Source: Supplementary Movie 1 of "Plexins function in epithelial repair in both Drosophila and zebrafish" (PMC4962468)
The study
The authors wound the wing imaginal disc, the larval epithelium that later forms the adult wing, inside living third-instar Drosophila larvae, and test which cell-surface and secreted proteins matter for its repair. They also study wounds in the fly pupal notum and zebrafish tail fin.

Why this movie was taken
It demonstrates the wounding method used in the genetic screen. A larva expressing GFP in the wing pouch (nubbin-Gal4 driving UAS-GFP; shown in greyscale, bright = GFP) is immobilised in ice water. Pressure is applied to the outside of the cuticle with a thin, dull-pointed tungsten needle, guided by the GFP. The methods say the right wing pouch is the target and the other side serves as an uninjured control; no label in the frames marks which is which. Single panel, no gene knockdown mentioned. Microscope, frame interval and scale are not stated for this movie, and no clock or scale bar is visible.

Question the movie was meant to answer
What happens to the GFP-labelled wing pouch, and to the larva around it, when the needle is pressed on the cuticle?

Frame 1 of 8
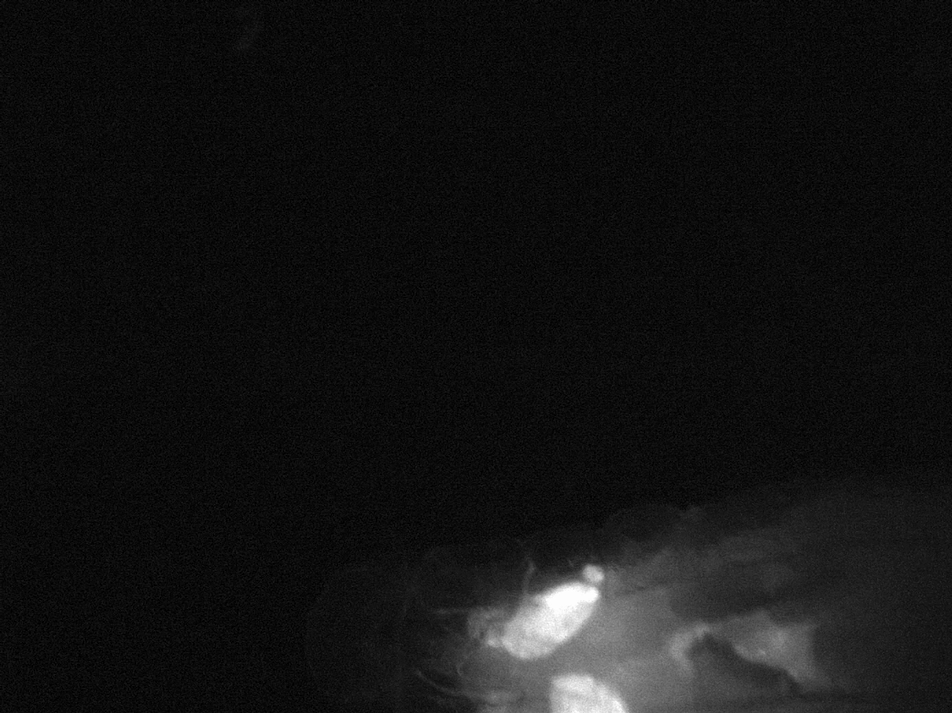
The wing pouches of this chilled third-instar larva look undisturbed, so this is the state before wounding. Nubbin-Gal4 drives GFP in the pouch, the part of each wing disc that will become the wing blade, and two bright, smooth-edged domains lie on either side of the body, one cut off by the field edge. The fully visible pouch is an unbroken oval, but its tail-side half is brighter and steps down near mid-length, probably where the curved epithelium overlaps itself or a structure lies above it. The small bright body touching its tail end is probably the haltere pouch, which nubbin-Gal4 also labels (PMC5576073). The dimmer signal further back probably comes from gut or fat body, as autofluorescence or weak driver activity. The body seems to taper toward the head on the side with the fine filaments.

Each disc is an epithelial sac, with a columnar layer facing a thin squamous peripodial layer across a lumen. It hangs in hemolymph under the larval epidermis and cuticle, and normally grows there until metamorphosis. Because the disc is soft and the cuticle tough and flexible, a blunt needle should be able to transmit force inward and tear the epithelium while leaving the body wall closed, so repair can proceed in the living animal. The experiment tests that step. No needle contact, indentation or break in the GFP domain is visible yet, and ice-water immobilisation should limit muscle movement.

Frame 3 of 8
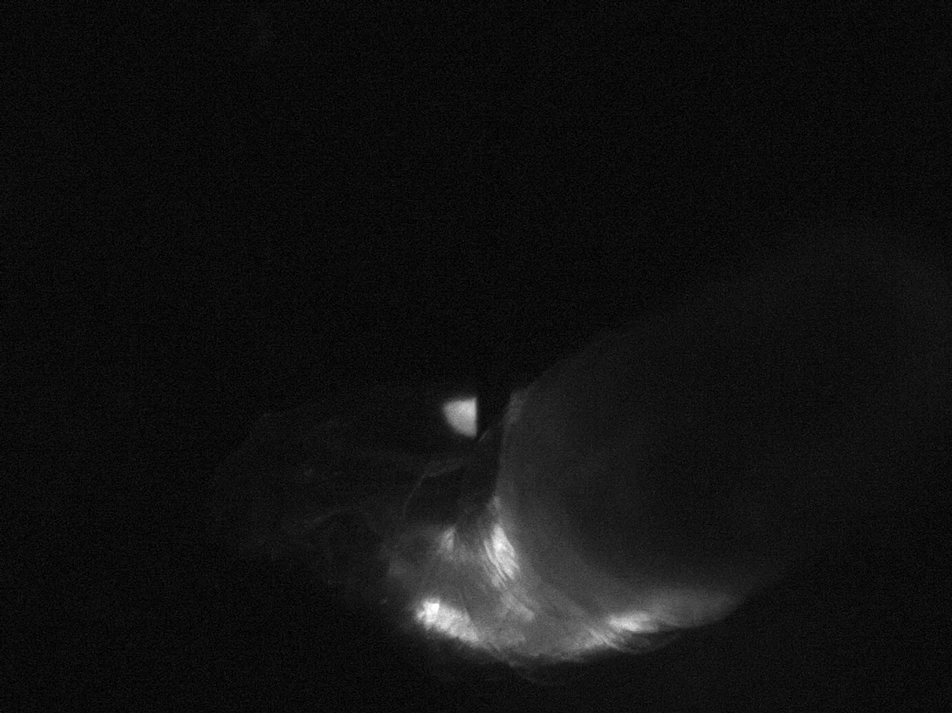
The needle has now been laid across one wing pouch and the body wall under it is strongly deformed. First the larva is rolled so that this pouch sits on the flank facing the needle, and the opaque tip crosses the pouch near mid-length, leaving GFP-positive tissue on both sides. It is probably the pouch that was fully visible before, since its tail-side half is again the brighter. The opposite pouch, with its probable haltere pouch, lies uncovered nearer the middle of the body, so at this step only one disc is being targeted.

The larva then bends sharply at the needle. Its thin front end stays faintly visible ahead of the tip, while the trunk behind swells into a broad, dim dome. In a fluid-filled larva, squeezing one region should push hemolymph and soft organs elsewhere, which could inflate the trunk. Only the head-side piece of the target pouch remains visible, and its perfectly straight edge is most likely the needle's shadow, since torn epithelium would rarely end so cleanly. Streaked signal under buckled cuticle lies where the opposite pouch was, so it may be that pouch seen through folds, although autofluorescence is possible. No obvious fluid leak or cuticle break is visible, and tearing beneath the needle can't yet be judged.

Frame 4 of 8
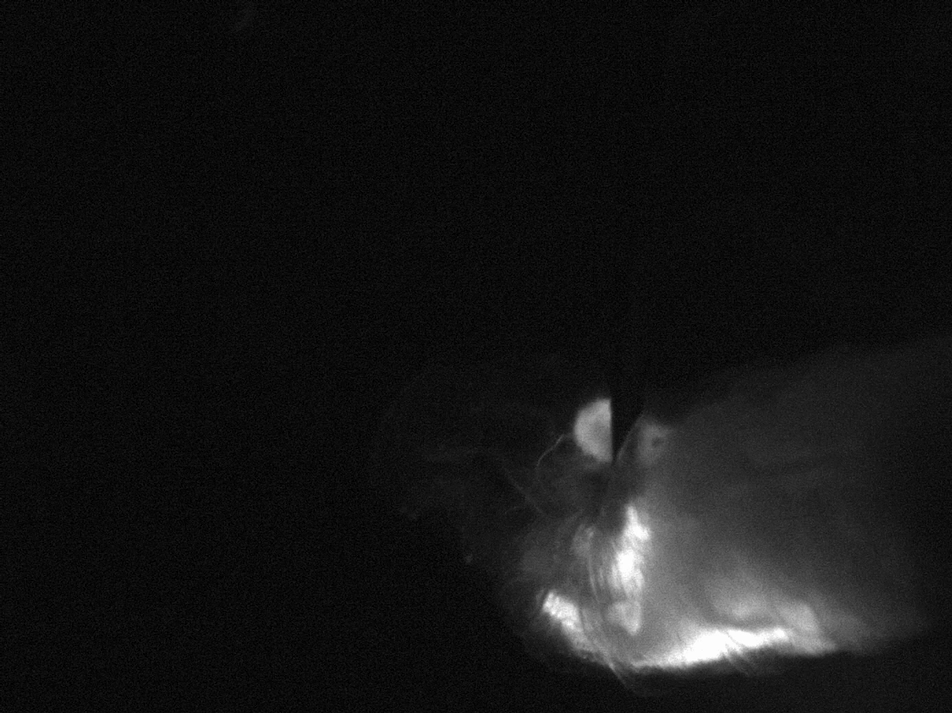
The needle still lies over the targeted wing pouch, and the tissue beside it still looks like a coherent sheet. A dark, tapered silhouette, almost certainly the tungsten tip, forms the pouch's straight edge, which is therefore shadowing rather than a cut. More of the head-side part of the GFP domain is exposed than before, with a smooth, rounded free margin. Its slightly dimmer interior could reflect curvature or compression of the epithelium, but isn't evidence of a hole.

On the tail side of the needle, a faint ring-like signal has appeared. It is probably the other end of the same pouch, which the needle was seen to cross at mid-length, though the haltere pouch is possible.

The larva remains kinked at the needle, but the broad dome behind has flattened into a longer trunk, so the load on it has probably been redistributed. Streaked folds still cover the bright tissue where the opposite pouch should lie, so the body wall is buckled there and that disc is probably squeezed too. No GFP fragments or obvious fluid leak are visible, and tearing beneath the needle can't be judged until it lifts.

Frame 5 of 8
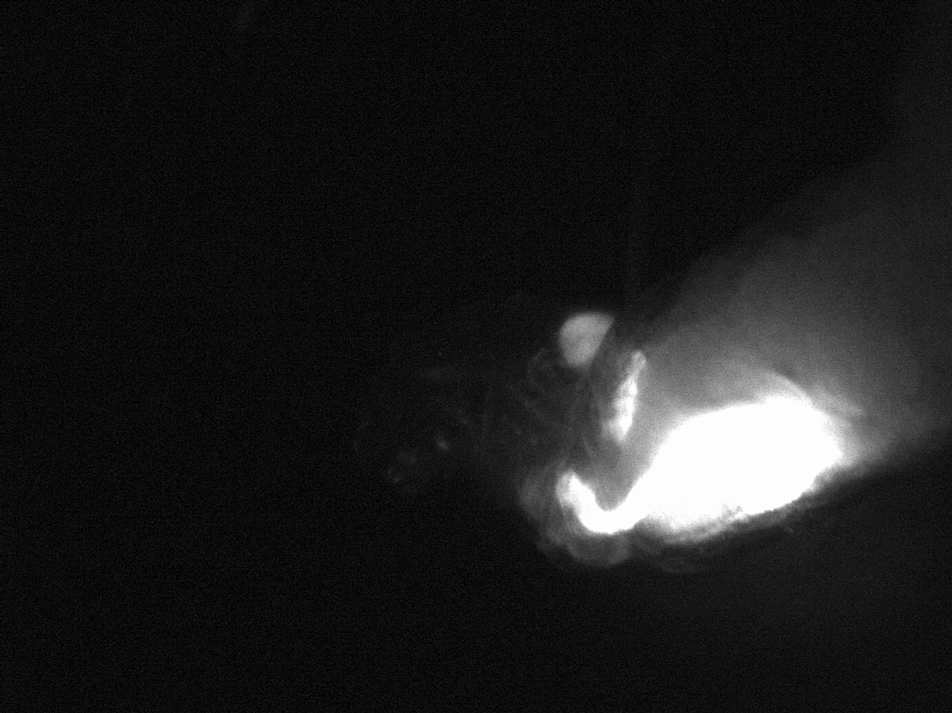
The larva is still kinked at the needle, and the targeted wing pouch has been carried along with the body wall with no visible tear in the part that can be seen. Its exposed GFP domain has tilted, yet its free margin stays smooth and its interior looks more even than before. The earlier dim centre was therefore more likely curvature or compression than lost cells. The straight edge is now oblique, and the faint needle shaft ends near its upper corner, so the needle or a fold of cuticle in the kink may hide the rest; a cut beneath can't be excluded. The ring-like signal has vanished, probably covered or moved out of focus.

A narrow, beaded bright strip lies behind and below this domain, about where the opposite pouch should be. It is probably that pouch foreshortened by the bend, so the pressure seems to reshape tissue beyond the target.

The huge, saturated patch along the far flank grows out of the streaked band already seen there, too abruptly and extensively for disc repair or new GFP synthesis. It could be gut, fat body or salivary gland brought toward the surface by rolling and pressure, and many Gal4 enhancer-trap drivers are active in salivary glands (PMC12071433); glare may add to it. The pale mass behind is continuous with the front end, so it is the larval trunk, swollen behind the constriction.

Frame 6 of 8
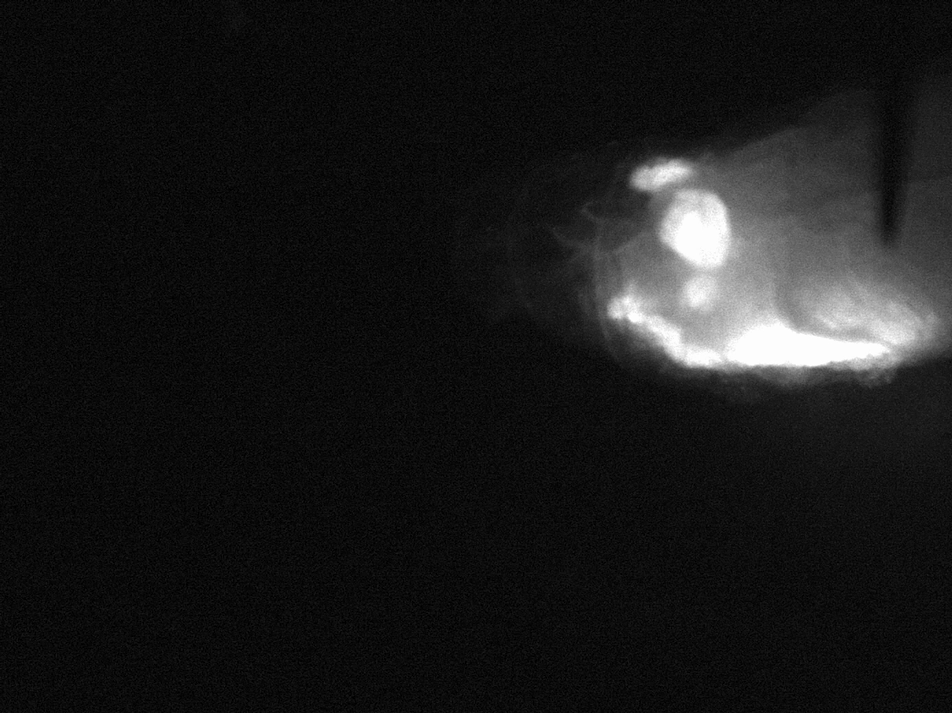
The needle has come off the discs, and the larva's front end has relaxed from its sharp kink. The tip lies well behind, toward the tail, so neither pouch is being pressed at this moment. The rounded pouch that now shows its whole outline is most likely the opposite, untargeted one: it sits inward of the flank with its probable haltere pouch beside it, in the same arrangement as when the needle first lay on its partner. Its continuous sheet therefore says nothing about the target. Its brighter centre probably reflects folded or stacked epithelium.

The targeted pouch is probably the narrow, patchy strip at the flank facing the needle. It appears only a little over half as long as it did when the needle first crossed it, while the opposite pouch is nearly unchanged in size. That could be bending, collapse or tearing, but a nearly edge-on view could produce the same strip.

The saturated tissue has become a slender, beaded band along the far flank, still in the place where streaked signal lay during pressing. Its persistence through these rolled views suggests an internal organ, perhaps salivary gland or fat body, rather than a passing reflection. Whether the targeted pouch has been wounded remains unclear.

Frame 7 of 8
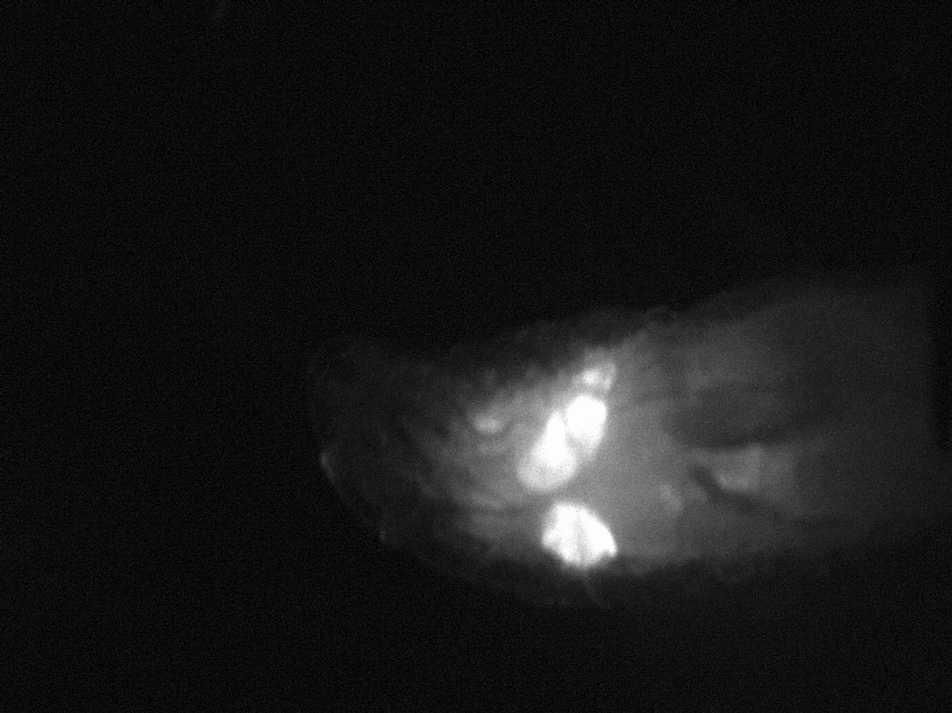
The targeted wing pouch may now be torn, the first plausible sign that force through the cuticle has wounded the epithelium. The larva has rolled back to its starting view, and the pouch on the needle side, with its probable haltere pouch at its tail end, shows two bright lobes divided by a narrow dark cleft. The cleft lies near mid-length, about where the needle crossed. The pouch is again about as long as before pressing, so no large piece has been lost and its short, strip-like look a moment ago was mostly viewing angle.

The evidence is not decisive. The same pouch already had a brightness step near this position before pressing, so a pre-existing fold or a trachea crossing it could mimic the cleft. The opposite pouch keeps a single compact outline, as expected for the uninjured control, yet its fine dark stripes are nearly as dark as the cleft; they are probably folds or overlying structures.

The needle tip is gone from over the discs. The body wall looks closed, with no obvious fluid leak, consistent with an internal wound. The saturated flank band is no longer seen, as expected if rolling has turned that flank away, so its identity stays open. Nothing here shows repair yet.

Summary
The wing pouch is a soft epithelial sheet inside a tough, flexible cuticle, so blunt pressure can deform or tear it without opening the animal. No clock is visible, so times are frame numbers. In frame 1 the one fully visible pouch is an unbroken oval with a brightness step near mid-length; the other is cut off by the field edge. In frame 2 the larva has been rolled and the needle tip crosses the needle-side pouch near mid-length, while the opposite pouch lies uncovered. In frames 3 to 5 the body is kinked at the needle, the trunk bulges behind it and only part of the targeted pouch shows. In frame 6 the needle is off the discs; the rounded, coherent pouch there is most likely the opposite one, and the target is probably the narrow strip at the flank. In frames 7 and 8 the larva lies again much as in frame 1, and the targeted pouch appears as two bright lobes divided by a dark cleft, at nearly its original length. The small patch beside it sits where the probable haltere pouch sat in frame 1, so it is more likely haltere than a torn fragment. No repair is seen.

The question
The movie answers partly. Pressing on the cuticle bends the larva and displaces its tissues (frames 3 to 5), and the targeted pouch afterwards appears split while the opposite pouch stays compact (frames 7 and 8). The cleft lies about where the needle crossed and persists in both last frames, so it is unlikely to be a momentary view. The body wall shows no obvious break or leak, consistent with an internal wound through closed cuticle. The moment of tearing was not seen, because the tool hid tissue and the larva rolled between frames. A fold or overlying trachea could also give the cleft: the pouch already had a brightness step there before pressing, the opposite pouch has dark stripes too, and the signal is saturated in places. Wound depth, cell death, small leaks and healing cannot be judged.

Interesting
First, the pouch seems to part along one narrow line rather than fragment. The needle's path is the simplest explanation, since it crossed at about that level, though the tear could follow a fold or a mechanically distinct line such as the dorsal-ventral boundary. In the same study's reconstructions 18 hours after wounding, the pouch with PlexA inhibited carries a single cleft and the control does not, so one line is a plausible wound shape. Confidence is low to moderate. Dissecting discs immediately and staining for Wingless, F-actin and E-cadherin would test this.

Second, the whole front of the larva is deformed, and in frames 3 to 5 signal that is probably the opposite pouch looks streaked or narrowed, so that disc was likely stressed too. It may not be a fully naive control; any response is a guess. The study reports a brief calcium flash after wounding, so imaging GCaMP in both pouches straight after pressing would test it, as would comparing a JNK reporter such as puc-lacZ and cleaved caspase in opposite discs and in discs from chilled, unpressed larvae.

Third, the body wall buckles yet appears closed. In other work, pinching larvae leaves the cuticle intact but interrupts the epidermal sheet beneath (PMC6352908), so a hidden epidermal wound could add systemic signals to disc repair. This is plausible but unseen here. Imaging labelled epidermal membranes after pressing, and pressing away from the disc as a control, would test it.

